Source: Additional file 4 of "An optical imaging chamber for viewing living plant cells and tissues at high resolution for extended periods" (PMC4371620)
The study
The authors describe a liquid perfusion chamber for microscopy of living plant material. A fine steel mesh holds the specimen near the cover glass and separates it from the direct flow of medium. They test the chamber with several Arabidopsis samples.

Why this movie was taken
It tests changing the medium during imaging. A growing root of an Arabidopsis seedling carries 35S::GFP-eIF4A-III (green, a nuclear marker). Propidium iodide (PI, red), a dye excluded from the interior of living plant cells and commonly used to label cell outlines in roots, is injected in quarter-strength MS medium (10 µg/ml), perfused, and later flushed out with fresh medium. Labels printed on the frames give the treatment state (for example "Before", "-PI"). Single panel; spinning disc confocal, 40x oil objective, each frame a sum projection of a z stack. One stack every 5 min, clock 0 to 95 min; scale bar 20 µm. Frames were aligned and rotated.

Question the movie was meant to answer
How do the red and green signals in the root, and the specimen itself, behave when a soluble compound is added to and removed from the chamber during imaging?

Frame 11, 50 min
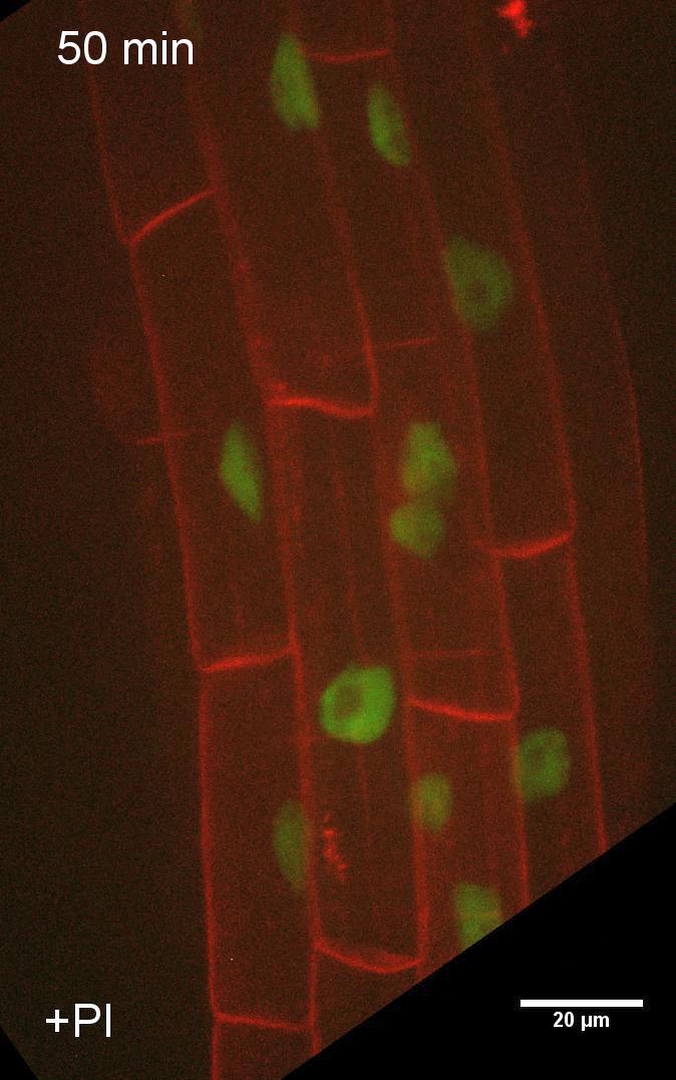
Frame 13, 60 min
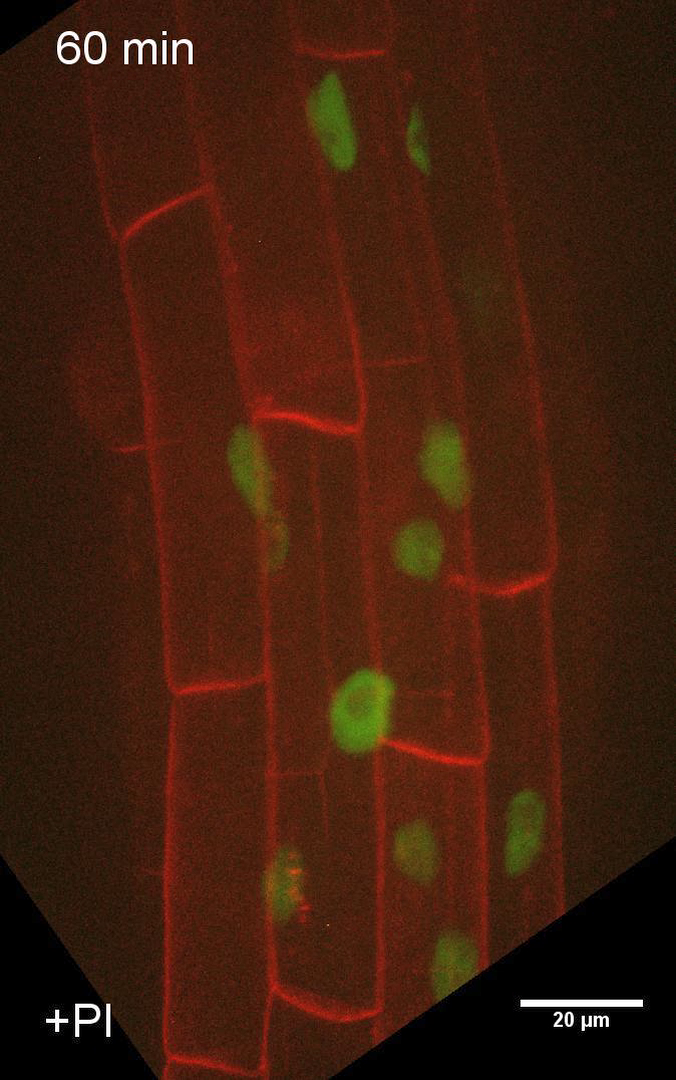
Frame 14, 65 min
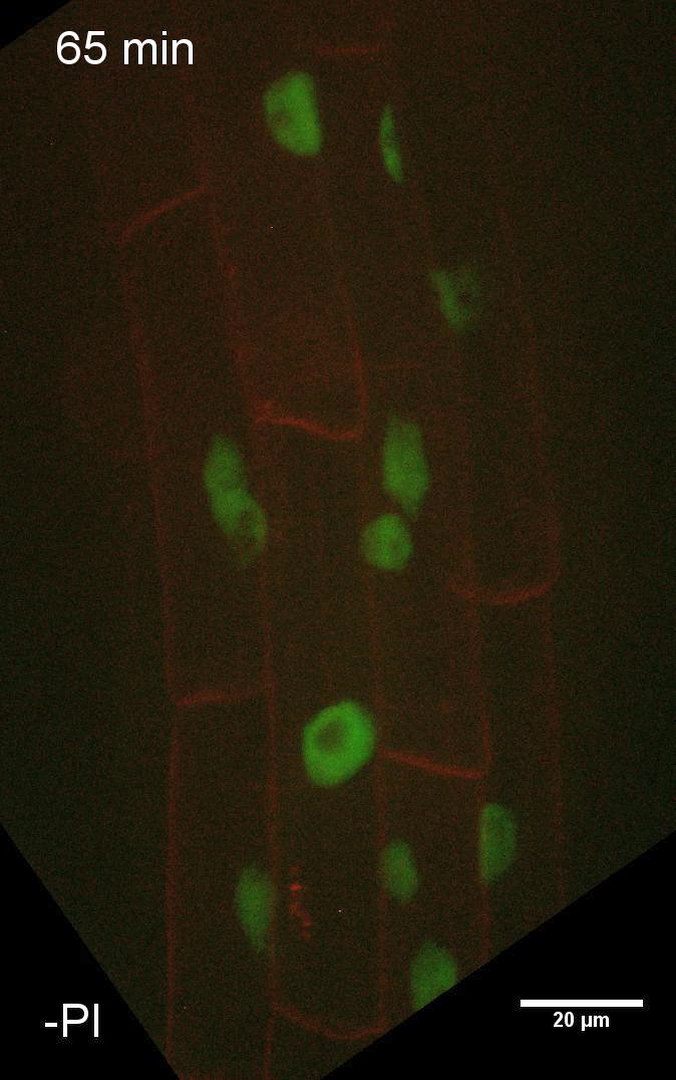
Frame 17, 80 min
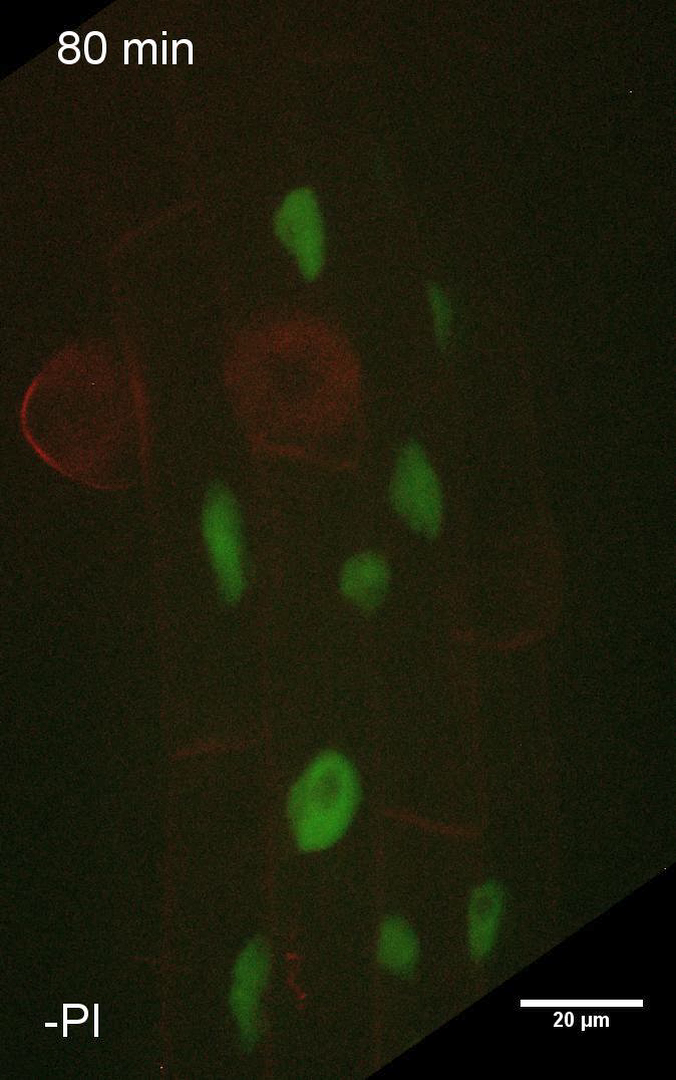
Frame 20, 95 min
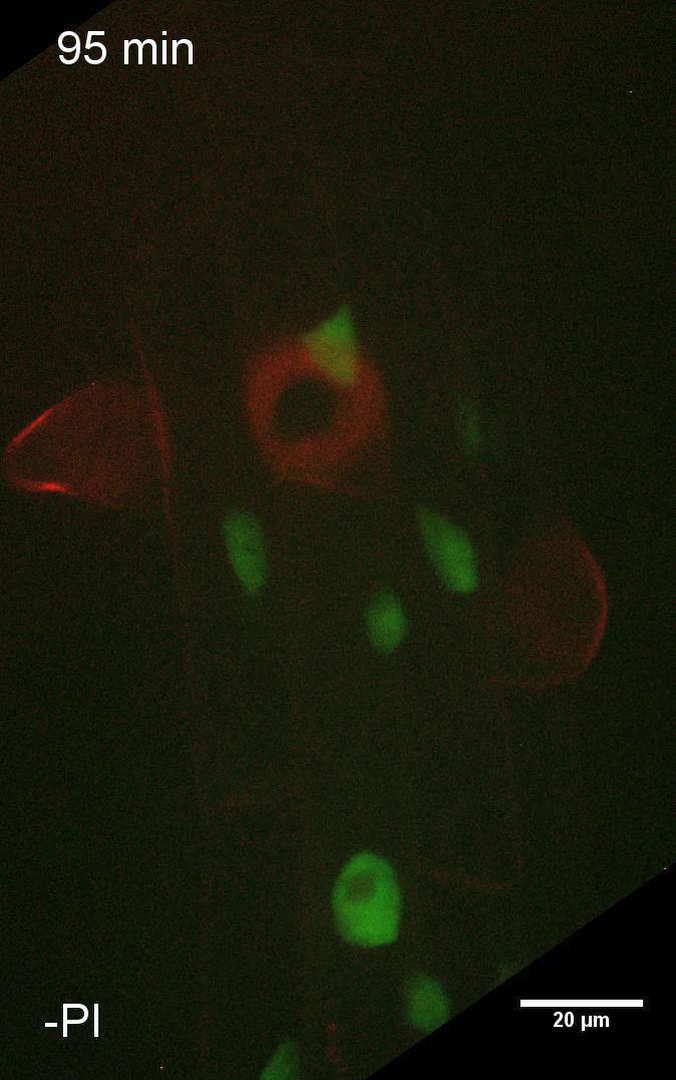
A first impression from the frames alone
The long mid-cell nucleus abruptly moves towards the tip end in the last interval. Seen: this nucleus kept close to the level of the neighbouring file's cross wall, slightly shootward of it, from 65 to 90 min. At 95 min it lies on the tip side of that wall. The relative shift is roughly 6 to 7 µm in 5 min, while that wall and a nearby nucleus move together by less. The shift runs along the root axis, unlike the sideways offsets at 60 and 75 min. Inference: this cell is the next younger cell in a file that has just made a hair, so its nucleus may be starting the tip-ward migration seen earlier in its older neighbour, perhaps before any bulge is visible. The earlier notes do not mention it. Only one interval shows it, so a transient nuclear excursion is equally possible.

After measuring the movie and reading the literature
A nucleus jumps tipward in a root cell
In the last five minutes of the movie, one root-surface cell's nucleus slides about 7 µm towards the root tip inside its cell, possibly the start of the well-known nuclear trip to a future root hair, but it is seen in one interval only and the expected hair site is already out of view.

What cannot be tested comes first. To call this the start of migration to a hair one needs later frames, a hair in this cell, a fate marker and 3D position. The movie has none of these. The cell's tip end reaches the frame edge at about 75 min, and the expected hair site is outside the frame at 90 and 95 min (extrapolated). The phrase 'before any bulge is visible' therefore has no support.

The displacement itself is real: one nucleus, one step. This bright nucleus lies about halfway along a surface cell in the same file as, and on the tip side of, a cell whose root hair appears end-on. Between 90 and 95 min it advances 70 px tipward in the image while the flanking walls advance 23-24 px. The net step is 6.9-7.6 µm against walls and 6.6 µm against red specks overlying the same cell. None of its 16 other steps exceeds about 3.2 µm. Its size and brightness do not change.

Three results weaken the developmental reading. First, the nucleus had already moved about 5.5 µm shootward at 50-60 min and come about halfway back. Second, in the last interval 3 of 7 tracked nuclei step tipward by a similar 7.1-8.5 µm, while the other 4 stay within 1.7 µm. One of the three is the older hair cell's nucleus; the third is a dim nucleus in an unidentified cell to the right. Third, large steps are therefore not restricted to this file, as my stricter matching had suggested. A sample shift during the z stack that displaced only some depths could give such a pattern. Two of three walls show no displaced copy and the left wall is ambiguous; depth is lost in the projection.

The best guess remains the ordinary nuclear trip towards a forming hair, at about 50%, against 33% for a transient excursion, 12% for a shift within the stack and 5% for a shared response. Direction, file and step size fit the older neighbour, whose nucleus makes tipward steps of 3-10 µm with one reversal. The published sequence is movement down the cell and then sideways to the hair site, with arrival after bulging in 100 of 100 cells (PMC13596882). Cause and mechanism are untested here.

The passages of the source paper that I read, and Figure 6, do not mention nuclear movement or hairs.

In short: the observation is correct and slightly larger than stated, the reading undecided, the likely process already known.

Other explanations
(1) Transient excursion without hair formation, about 33%. For: the earlier 5.5 µm excursion with partial return. Against: the last step is about twice any earlier single step of this nucleus. Undecidable after 95 min.
(2) Sample shift during the z stack, displacing only objects at some depths, about 12%. For: 3 of 7 nuclei move by nearly the same 7.1-8.5 µm in one interval. Against: 4 of 7 nuclei, three walls, the speckle chain and both hair outlines (+14 and +15 px) do not; the target nucleus is not smeared; the right wall has no second copy at the displaced position (contrast 1.2, off-wall SD 0.77), nor has the tip wall (1.2, SD 2.05). The left wall shows a weak peak (3.0, SD 1.06), which is ambiguous. Depth cannot be measured in projections, so this is not excluded.
(3) A shared response, for example to handling or the PI flush, about 5%. For: synchrony. Against: the flush was between 60 and 65 min, 25-30 min earlier. No unflushed control.
Whole-frame drift, rotation or growth is excluded by the wall fit and the same-cell chain.

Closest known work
PMC13596882 (opened), Takatsuka & Yasuda 2026, is the nearest. Same: nuclei of Arabidopsis hair precursors leave the cell centre and travel down and then laterally to the hair site. Different: 15-min median-plane imaging of H2B-tdTomato; the nucleus arrived at the site after bulging in 100 of 100 cells, and bulge-less cells did not do this step. Left as new here: only a finer (5-min) sample of one step in one cell of unproven fate.
Nakamura et al. 2018 (PMC5761770) and Takatsuka et al. 2026 PNAS Nexus (tried as PMC13152013) are known only through its reference list; neither could be opened.
PMC3982112 (passages opened): review; the nucleus follows the growing hair tip.
PMC7496891: no match for nucleus.

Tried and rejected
Common axial offset of everything: rejected. Focus or segmentation jump: rejected. My own earlier claim that steps above 5 µm occur only in this file: withdrawn after relaxed matching found a third moving nucleus. 'The 60-min offset is sideways': rejected. Search for a bulge in the target cell at 95 min: impossible, off frame. Wall-doubling test for a shift within the stack: negative for two walls, ambiguous for the left one. Tip-wall tracking at frame 16 is unreliable (contrast 3.0), so later cell fractions are extrapolated.

